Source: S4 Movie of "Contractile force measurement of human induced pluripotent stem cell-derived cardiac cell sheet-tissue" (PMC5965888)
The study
The authors grow purified cardiomyocytes derived from human iPS cells (line 201B7) into a confluent sheet, transfer it onto a fibrin gel sheet, and build a device to measure its contractile force.

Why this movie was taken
It is part of the basic description of the cell sheet-tissue, 4 days after transfer to the gel. The tissue was loaded with the calcium dye Fluo-8 and imaged with a low-magnification macroscope and a fast 100 × 100 pixel camera, in medium containing 30 mM 2,3-butanedione monoxime. No pacing or drug test is mentioned for it. Left: grey view of the tissue with colour overlaid to display the processed, baseline-corrected fluorescence change (labelled dF); the colour scale is not given. Right: fluorescence traces (black, red, blue) from the three boxed regions, 900 ms per division, each with its own vertical scale. The printed clock runs from 1230 to 10230 ms, about 33 ms per frame. Scale bar 1 mm.

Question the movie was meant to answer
How does the intracellular calcium signal behave over time and across the cell sheet?

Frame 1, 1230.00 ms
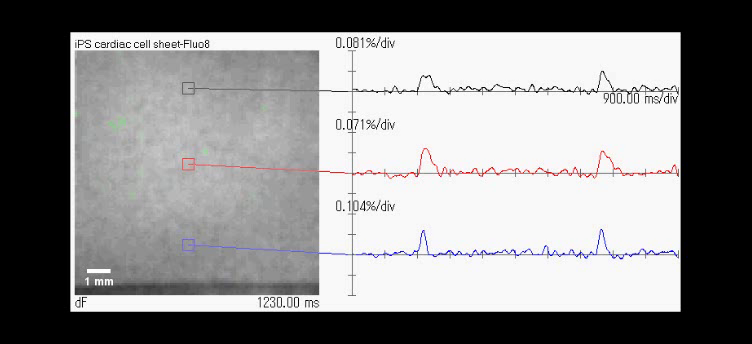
The sheet is a confluent layer of human iPS-derived cardiomyocytes on fibrin, and at this moment it is in diastole, with cytosolic calcium low and the cells between beats. In cardiomyocytes generally, an action potential opens L-type calcium channels, the entering calcium triggers further release from the sarcoplasmic reticulum through ryanodine receptors, and SERCA and the sodium-calcium exchanger then clear it. Gap junctions pass the excitation from cell to cell, so a well-coupled sheet should fire as one tissue. Fluo-8 brightens when it binds calcium, and butanedione monoxime inhibits myosin, so calcium can be followed with little movement; at 30 mM it may also alter calcium handling and excitability.

All three regions sit near baseline at the start of their traces, and the few scattered specks of Fluo-8 signal form no coherent front, so they are probably noise. The traces already display the whole recording: two calcium transients lie ahead, beginning near 3.0 and 8.0 s on the clock, at nearly the same time in regions several millimetres apart. With no pacing mentioned, this suggests slow spontaneous beating, about 12 per minute, in an electrically connected sheet. The movie can now test whether calcium rises everywhere together or spreads from one site.

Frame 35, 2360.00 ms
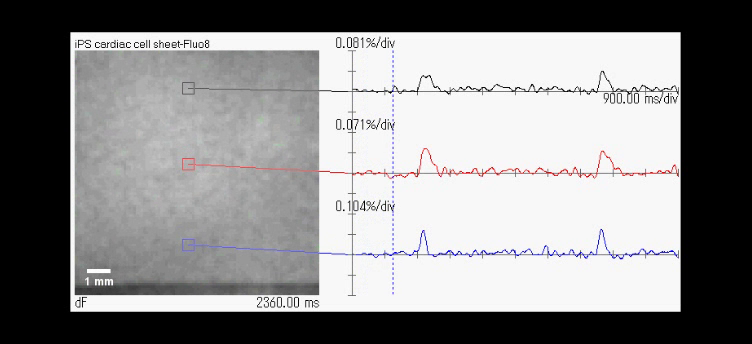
The sheet stays in diastole for this whole 1.1 s: its cardiomyocytes hold cytosolic calcium low, and no region starts a beat. Specks of Fluo-8 signal appear in different places from moment to moment and neither persist nor spread to neighbouring tissue, which supports reading them as noise rather than local calcium release. The small bump in the upper region's trace close to this time is no bigger than others in that trace that lead to no beat, so it is not good evidence of an early focus there.

The quiet does not mean the cells are inactive. In iPS-derived cardiomyocytes generally, the membrane can drift slowly toward threshold between beats, through pacemaker current and sodium-calcium exchange, while SERCA keeps the sarcoplasmic reticulum loaded. Some cells, possibly outside the field, are probably doing this now, but bulk Fluo-8 cannot show it. The first transient is still about 0.65 s away.

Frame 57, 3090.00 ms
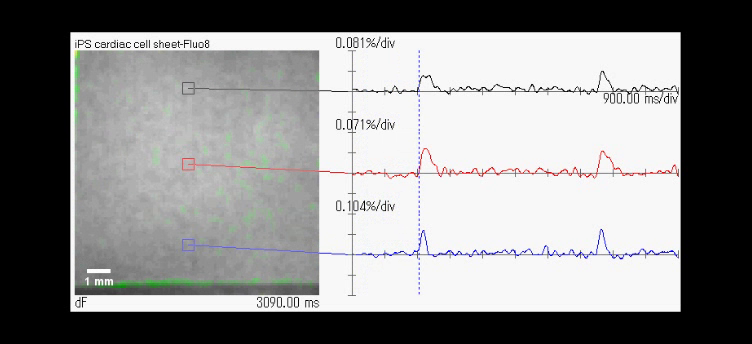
The sheet leaves diastole and begins its first beat: cytosolic calcium is starting to rise in many places at once. At 2960 ms the cardiomyocytes were still quiet, but by 3090 ms small patches of Fluo-8 signal dot the central and lower tissue, mostly on the side away from the boxes, and the cursor sits on the upstroke of all three traces. An action potential has probably just crossed the sheet, opening L-type channels and triggering sarcoplasmic reticulum release, though voltage is not measured.

The patches are more numerous than the earlier noise specks, but they form no continuous front. They may mark tissue that fires slightly earlier, or simply where a weak, general rise first passes the display threshold, so they do not identify a pacemaker site. The strong signal along the field's borders is not evidence of one either: it flickered on and off during diastole while the traces stayed flat, so slight movement at a brightness edge is more likely.

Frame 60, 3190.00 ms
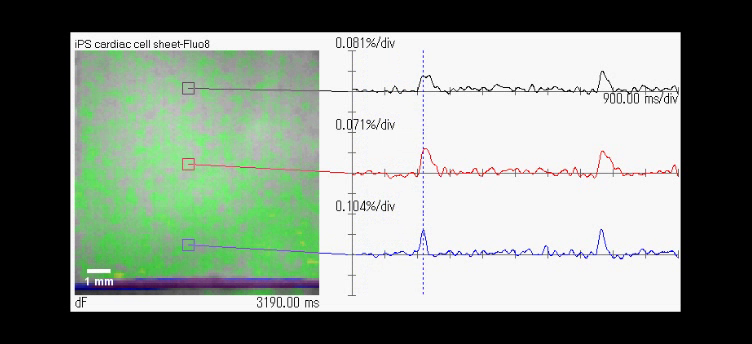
The whole sheet now raises its cytosolic calcium: within 100 ms, Fluo-8 signal grows from scattered patches to cover most of the roughly 10 mm field. Sarcoplasmic reticulum release is probably adding to L-type entry in cells excited almost together through gap junctions. The lower region is at its peak and the middle one close to it, while the upper trace has reached its low plateau.

The patches thicken first in the lower tissue, mainly on the side away from the boxes, and the top fills last. Amplitude may explain the difference between bottom and top, because the lower region's transient is about twice as large as the upper's by the trace scales and would cross the display threshold sooner even if all fired together. It explains the side-to-side difference less well: the lower tissue on the boxes' side lags by about 40 ms, yet fills just as completely. Rapid spread from the far side is therefore possible, although no sharp front shows it.

The lower border swings to an apparently opposite-sign signal as calcium rises, thickest midway along. If this is a free edge of the tissue, residual contraction drawing it inward despite butanedione monoxime would produce that; free edges bow inward with each beat in the study's macroscopic movie of a similar tissue.

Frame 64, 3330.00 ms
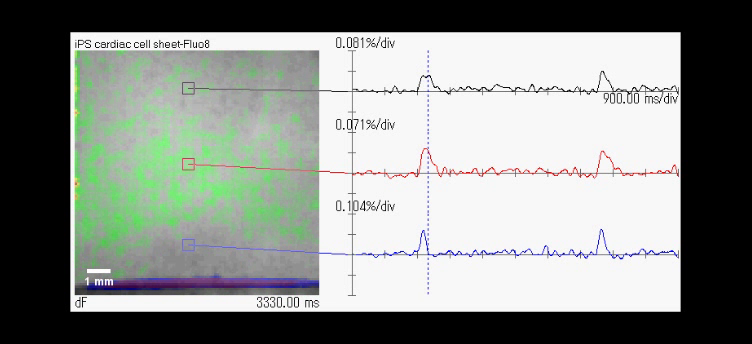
The lower tissue now ends its calcium transient while the middle of the sheet is still near its peak. Fluo-8 signal stays widespread at 3230 ms, then disappears first beside the lower border, and by 3330 ms the loss has advanced past the lower box. That region's trace has nearly reached baseline, the middle one has only begun to fall, and the upper one is still on its low plateau. The fading in the upper tissue may therefore be a weak signal slipping below the display threshold.

Threshold cannot explain the lower tissue, whose larger transient should stay visible longest. Because all three traces rise almost together, its transient is mainly shorter, not just earlier, lasting about 0.14 s at half height. SERCA and sodium-calcium exchange probably clear calcium after repolarization, perhaps sooner or faster there. However, such a fast return is unusual: in other iPS-derived cardiomyocyte layers paced every 2 s, calcium took about 1.4 s to recover by 80% [PMC9830584]. Residual movement near the edge may be cutting the signal short, and butanedione monoxime may shorten transients more generally.

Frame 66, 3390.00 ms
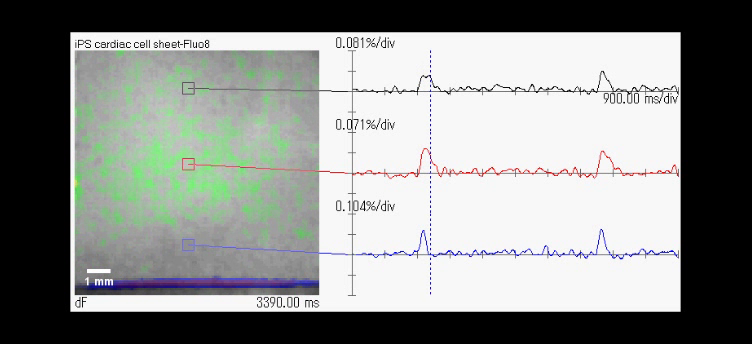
The sheet is now in the decline of its first calcium transient, with the central cardiomyocytes the last to hold a clear signal. Over 60 ms the Fluo-8 patches thin out across the field, and the remaining lower-corner tissue on the boxes' side nearly clears. The middle region has dropped well below its peak, the upper one is just leaving its plateau, and the lower one stays at baseline. SERCA and sodium-calcium exchange are probably now removing calcium faster than it enters or is released.

Central patches shrink and break up rather than being erased by a sharp front, as expected when a weak, declining signal crosses the display threshold unevenly. The quiet lower zone widens only slightly, so it looks more like a regional difference in transient duration than a travelling recovery wave. The lower border keeps its strong signal beside tissue already at baseline. It is not tracking calcium there, and contraction normally outlasts the calcium rise, so residual movement remains plausible.

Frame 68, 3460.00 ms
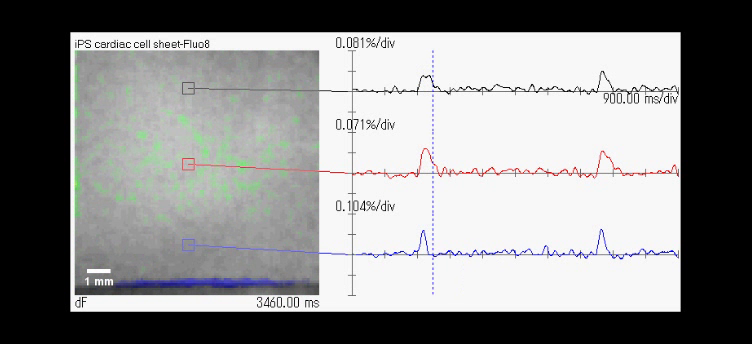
The sheet is now late in the decline of its first calcium transient, its cardiomyocytes returning toward diastolic calcium. In 70 ms the Fluo-8 signal shrinks from broad patches to sparse specks, most of them in a central band, as the tissue above and below empties. The middle region has fallen to less than half its peak, the upper one is partway down, and the lower one stays at baseline. SERCA is probably returning most of this calcium to the sarcoplasmic reticulum, with sodium-calcium exchange exporting the rest.

The specks fade in place with no travelling edge, which again fits local decay crossing the display threshold. The traces show a tail still to come in the middle region, so tissue that looks clear here need not have fully recovered.

The lower border signal also narrows and loses its strongest core, well after calcium beside it reached baseline. That delay fits tissue relaxing after a small residual contraction, though movement is not measured directly.

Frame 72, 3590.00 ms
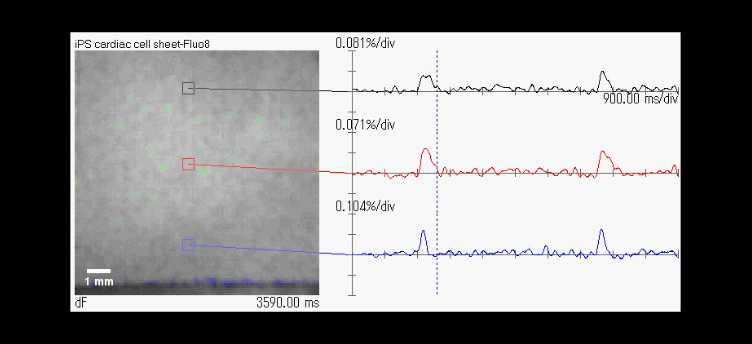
The sheet is completing its first calcium transient, and its cardiomyocytes approach diastolic calcium across the field. Most of the remaining Fluo-8 signal fades by 3530 ms, then the last specks dim more slowly. The traces show that recovery is not quite finished: the middle region keeps a tail of about a fifth of its peak, and the upper one keeps nearly a third of its own small peak. Both transients therefore last roughly half a second, against about 0.3 s in the lower tissue. The upper region is as slow as the middle, so its early disappearance from the display reflects a weak signal more than fast recovery.

Several of the last specks, including one beside the middle box, stay in place as they fade, unlike the shifting specks of diastole. They are probably small groups of cells with larger or slower transients, or spots with more dye. SERCA has probably returned most of the calcium to the sarcoplasmic reticulum.

The lower border signal shrinks steadily over about 70 ms, then flickers weakly. This fits the end of residual movement, as tissue relaxing after contraction would show, though a display threshold could sharpen the loss.

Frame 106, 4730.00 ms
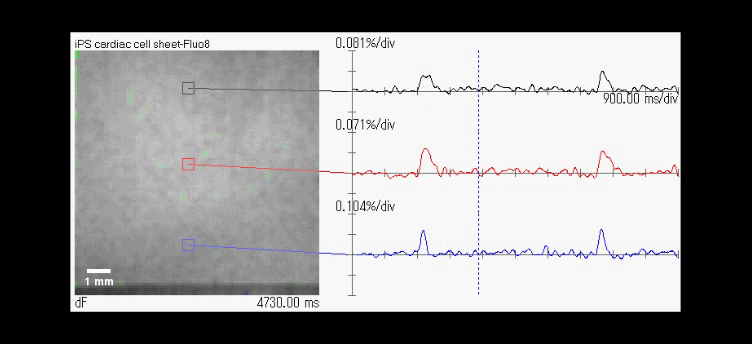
The sheet is back in diastole and stays there for this whole 1.1 s, its cardiomyocytes holding cytosolic calcium low with no new beat. All three traces stay close to baseline, and the specks of Fluo-8 signal come and go without spreading. The middle region's small bump near 3.8 s, just after its transient, could suggest a weak late calcium release. However, it is about the size of other bumps in that trace and the other two regions do not share it, so noise is more likely.

The lower border's strong beat-time signal is essentially gone by 3790 ms, as expected if it came from movement during the beat. What remains at the borders is a weak flicker that returns about every 0.2 s while the traces stay flat. Its rhythm continues in step with the flicker before the beat, so the beat did not reset it; steady vibration or an imaging rhythm is more likely than cell activity.

Calcium stores are probably refilled by now, while the membrane drifts slowly toward threshold. The next transient is still about 3.2 s away, so diastole occupies most of this slow cycle; butanedione monoxime may contribute to the slow rate.

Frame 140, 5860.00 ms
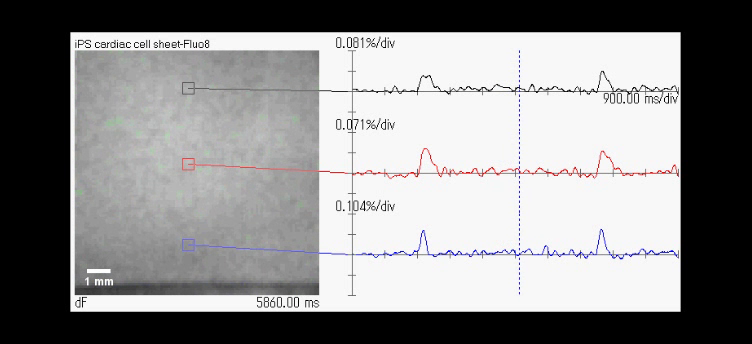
The sheet remains in diastole for another 1.1 s, and its cardiomyocytes keep cytosolic calcium low without starting a beat. The upper region's trace carries a low, broad bump near 5.2 s, but no patch of Fluo-8 signal gathers around that box and the lower region stays flat. Slow baseline drift or noise is therefore more likely than a local calcium release. If it were a release, it failed to excite its neighbours.

Fluo-8 specks become several times more numerous at 5400 to 5430 ms, though they still cover under 2% of the tissue, and thin out again by 5500 ms. They stay scattered and no trace starts a beat. The border signal keeps its roughly 0.2 s rhythm, alternating between the boxes' side and the lower border, and the specks rise just as the lower border takes its turn. That link suggests the same small movement or imaging rhythm produces many diastolic specks, rather than calcium release.

Underneath, the sarcoplasmic reticulum is probably loaded and the membrane still below threshold. The next transient is about 2.1 s away.

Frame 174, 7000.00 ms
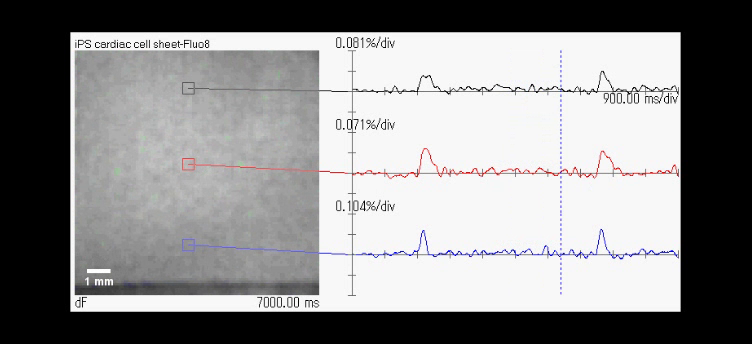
The sheet stays in diastole for another 1.1 s, and its cardiomyocytes hold cytosolic calcium low without a coordinated beat. The lower region's trace has its largest diastolic bump near 6.6 s, about a third the height of its beats. A brief local calcium release there is possible, but the other two regions do not share it and no Fluo-8 patch surrounds the box at 6630 ms, just after the peak. Noise or slight movement is more likely; any real release failed to excite the neighbouring cells.

The lower border signal appears briefly about every 0.2 s, most clearly at 6230, 6430, 6630 and 6830 ms, and vanishes in between while the boxes' side flickers instead. No beat accompanies it. It covers at most about half the area of the signal seen during the first beat and lacks that signal's strong core, so a background vibration and a beat-linked movement can probably be told apart.

The cells are probably still drifting toward threshold with loaded calcium stores. The next transient begins about 0.95 s from now.

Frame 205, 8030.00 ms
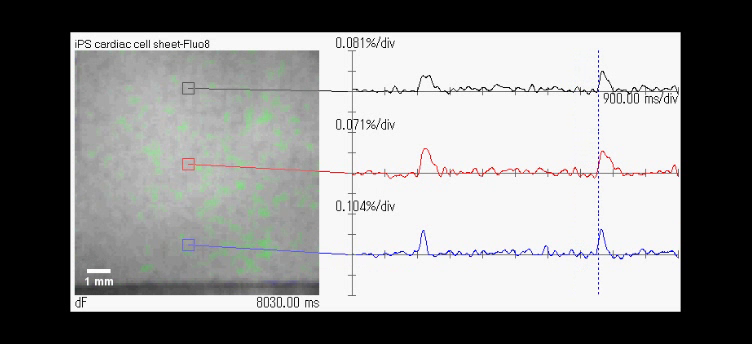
The sheet leaves diastole and begins its second beat, about 5 s after the first. Its cardiomyocytes are still quiet at 7860 ms, but by 8030 ms they raise cytosolic calcium in patches across the field, as all three traces climb together. An action potential has probably just crossed the sheet again, triggering L-type entry and sarcoplasmic reticulum release.

The patches are again densest in the central and lower tissue on the side away from the boxes, with a smaller cluster on the opposite side of the middle box. This resemblance to the first onset makes random noise an unlikely cause. It could reflect a repeated early-firing region, or fixed differences in dye loading or transient size; with no continuous front, the frames cannot tell which.

The border on the boxes' side keeps flickering about every 0.2 s without a beat, then is quiet as this beat starts, so this flicker is separate from excitation. The roughly 5 s interval supports slow spontaneous beating, although two beats cannot establish regularity.

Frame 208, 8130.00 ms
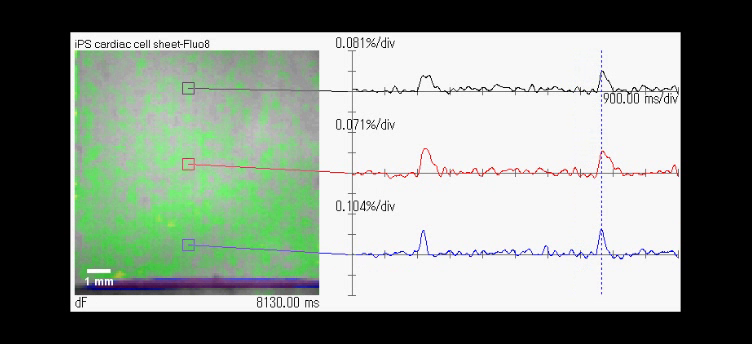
The whole sheet now raises cytosolic calcium for its second beat: in 100 ms, Fluo-8 signal grows from patches to cover most of the field, and all three traces are at or near their peaks. L-type entry and sarcoplasmic reticulum release are probably driving this in gap-junction-coupled cells.

As in the first beat, the lower tissue away from the boxes fills early, the boxes' side follows over the next 30 to 60 ms, and the top stays sparsest. The late-filling lower tissue on the boxes' side then gains the few spots that look strongest. A larger transient alone should have crossed threshold sooner, so this favours a real activation delay, with excitation probably spreading toward the boxes' side within a few frames. The delay repeats the first beat's, about 40 ms over roughly 6 mm, although there is still no sharp front.

The lower border switches signal by 8070 ms, again just as calcium rises, and quickly regains the strong, opposite-sign core seen in the first beat but in none of the flicker between beats. This repeat supports residual contraction pulling the edge inward.

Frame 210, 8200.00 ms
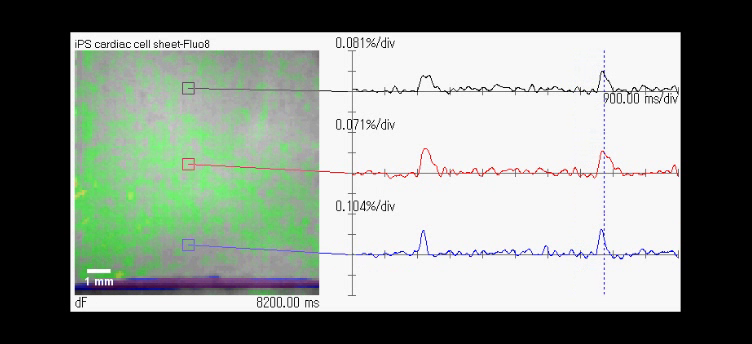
The lower tissue is already ending its second calcium transient while the middle of the sheet stays near its peak, as in the first beat. Within 40 ms Fluo-8 signal thins beside the lower border, and by 8200 ms the loss reaches the lower box, whose trace is falling steeply. The middle and upper traces have only begun to decline. This repeat makes the shorter lower transient a consistent regional feature, probably from earlier repolarization or faster clearance by SERCA and sodium-calcium exchange. Movement that recurs with each beat near that border could still produce the same pattern.

The lower corner on the boxes' side keeps its signal longer than tissue across from it, and the few strongest spots fade near the centre while others appear at the edge on the boxes' side. Late filling, late peaking and late clearing there together strengthen the case for a small activation delay toward that edge, though the spots are few.

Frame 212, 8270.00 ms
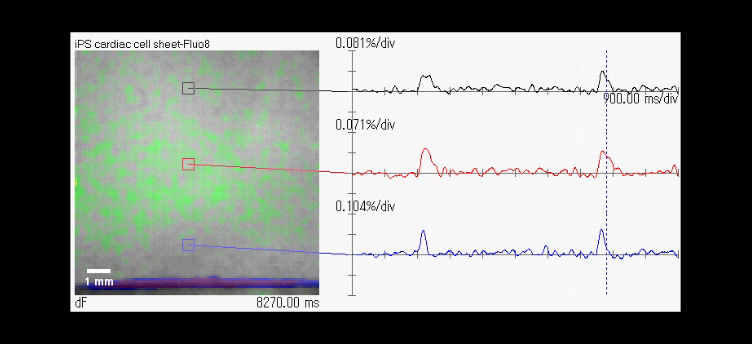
The sheet is now in the decline of its second calcium transient, with the central cardiomyocytes holding calcium longest. Within 70 ms, Fluo-8 signal thins over the upper tissue and clears around and beyond the lower box, leaving a patchy central band. The lower trace has dropped to roughly a third of its peak and the upper one is partway down, while the middle stays fairly high on a shoulder. SERCA and sodium-calcium exchange are probably outpacing calcium entry and release, with the central cells slower to clear or later to repolarize.

The lower corner on the boxes' side empties last among the lower tissue, and the few strongest spots fade to a trace at that edge. This fits the small activation delay suggested earlier, though a locally longer transient would look similar.

The upper region peaks and falls without the plateau of its first beat, so that plateau may have been noise on a weak signal rather than a fixed property. The lower border signal again outlasts the neighbouring calcium transient, as residual contraction could.

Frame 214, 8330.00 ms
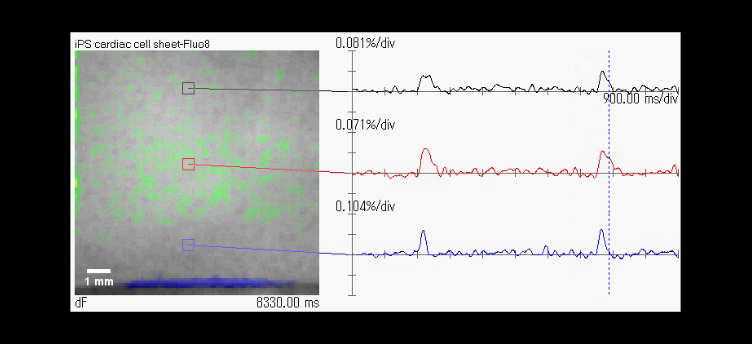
The sheet continues to lower cytosolic calcium after its second beat, and the central cardiomyocytes are again the last with a clear signal. Over 60 ms, Fluo-8 signal becomes sparse in the upper tissue and contracts to broken patches around and below the middle box. The middle region is still on its shoulder at about two-thirds of its peak, the upper one is down to about half, and the lower one is close to baseline. SERCA and sodium-calcium exchange are probably clearing the rest, more slowly or later in the centre. The upper tissue empties on the display before its trace has recovered, because its transient is weak.

The lower corner on the boxes' side nearly empties, but elsewhere the limit between quiet lower tissue and active central tissue barely moves while the central patches fade in place. This again favours a fixed regional difference in duration over a travelling recovery wave.

The lower border signal loses its strong core and narrows during the calcium decline, as in the first beat. That repeat strengthens the case for beat-linked movement, perhaps early relaxation.

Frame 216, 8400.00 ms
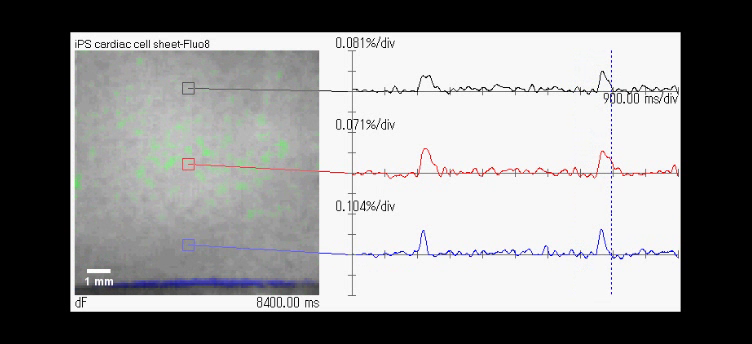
The sheet is now late in the decline of its second calcium transient, its cardiomyocytes returning toward diastolic calcium. Fluo-8 signal drops sharply by 8370 ms and more gently by 8400 ms, leaving sparse specks, mostly in the central band. The upper trace has fallen to roughly a quarter to a third of its peak and the lower one is at baseline, while the middle region is leaving its shoulder at more than half its peak. SERCA and sodium-calcium exchange are probably still clearing calcium in the central cells.

The sheet reached a similar state about 0.4 s after the onset of its first beat, so the overall time course repeats. Several remaining specks beside the middle box hold their positions as others fade, and one lingered there in the first beat too. This fits a lasting local difference in transient size, clearance or dye loading.

The lower border signal weakens, then forms a thinner but wider line. The 0.2 s background flicker would be turning the border the same way at about this time, so it may be adding to a fading contraction signal.

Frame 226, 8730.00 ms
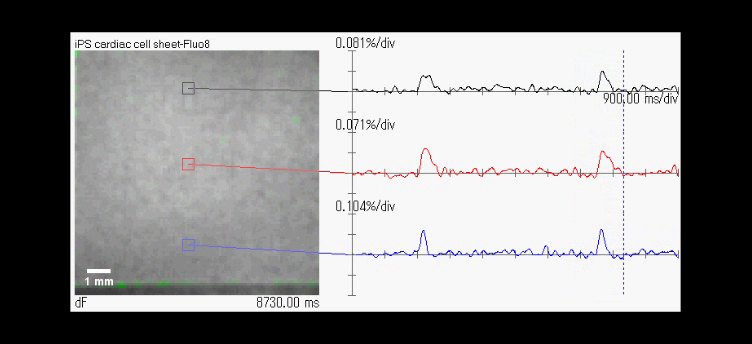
The sheet completes its second calcium transient and returns to diastole, with cytosolic calcium low across the field. Most remaining Fluo-8 specks fade by 8470 ms and nearly all are gone by 8500 ms, while the middle region's trace runs down a small tail to baseline by about 8700 ms. The central cardiomyocytes therefore recover last in this beat, probably through slower SERCA and sodium-calcium exchange clearance or later repolarization. In the first beat the upper region's tail lasted at least as long, so only the faster lower recovery repeats clearly. The second transient in the middle region has a lower peak than the first and a more drawn-out shoulder, so its shape varies somewhat between beats.

The lower region's trace sits slightly below baseline, but the dip is within the size of its noise and baseline correction could produce it, so it is not evidence of unusually low calcium.

The lower border signal collapses between 8400 and 8500 ms, about 0.5 s after onset, as in the first beat. This matching timing supports relaxation after residual contraction. The weak border signal at 8730 ms has the other sign and belongs to the background flicker.

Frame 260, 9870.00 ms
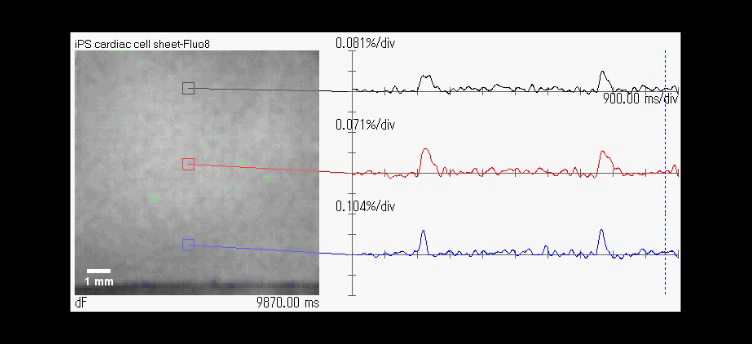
The sheet stays in diastole for another 1.1 s after its second beat, its cardiomyocytes holding cytosolic calcium low. The upper and lower regions share a small bump near 9.25 s, but the middle one stays flat and Fluo-8 signal does not spread across the field at 9300 ms. A common drift or movement is more likely than a weak beat, which should also reach the tissue between them.

A few specks beside the middle box stay close to the same place between about 9300 and 9670 ms. This qualifies my earlier view that diastolic specks always shift; they may mark sites of slow calcium fluctuation or uneven dye, but they excite no neighbours.

The lower border flickers at about 8930, 9130 and 9350 ms and is quiet in between, keeping the 0.2 s rhythm that continues through the beats. This flicker has the opposite sign to the beat-time border signal, so it does not argue against residual contraction during beats.

The membrane is probably drifting toward threshold. At the earlier interval, the next beat would fall after the recording, leaving only one cycle measured.

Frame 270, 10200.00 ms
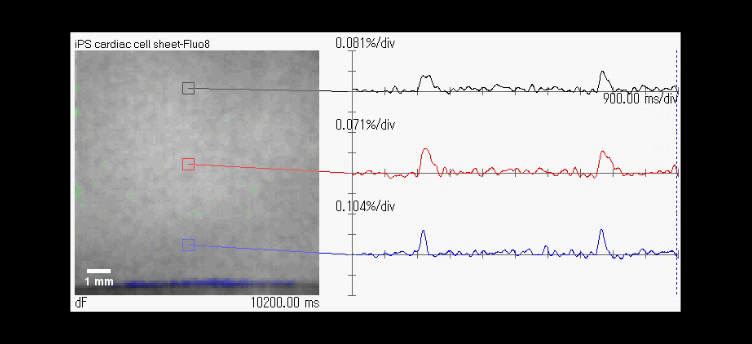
The sheet ends the recording in diastole, its cardiomyocytes keeping cytosolic calcium low about 2.2 s after the second beat began. Fluo-8 specks become slightly more numerous around 10100 to 10130 ms, as the middle trace bumps to about a third of its beat height and the upper one rises slightly, but they are nearly gone by 10200 ms. A weak, failed calcium release is possible, but the lower border signal surges at the same moment, so slight movement is more likely.

That border surge lasts about 0.2 s and is the largest outside the beats, so it is more than the usual flicker. It still reaches only about two-thirds of the beat-time extent and never forms the strong core seen in both beats. Beat-linked contraction therefore remains the better reading of the larger border signal. The surge leaves the lower trace nearly flat, so border movement of this size alone does not produce a transient, although larger movement could still shorten the lower ones.

Overall, calcium rose almost together across the sheet in two brief transients about 5 s apart, clearing fastest in the lower tissue. This fits electrically coupled cells, probably beating spontaneously.

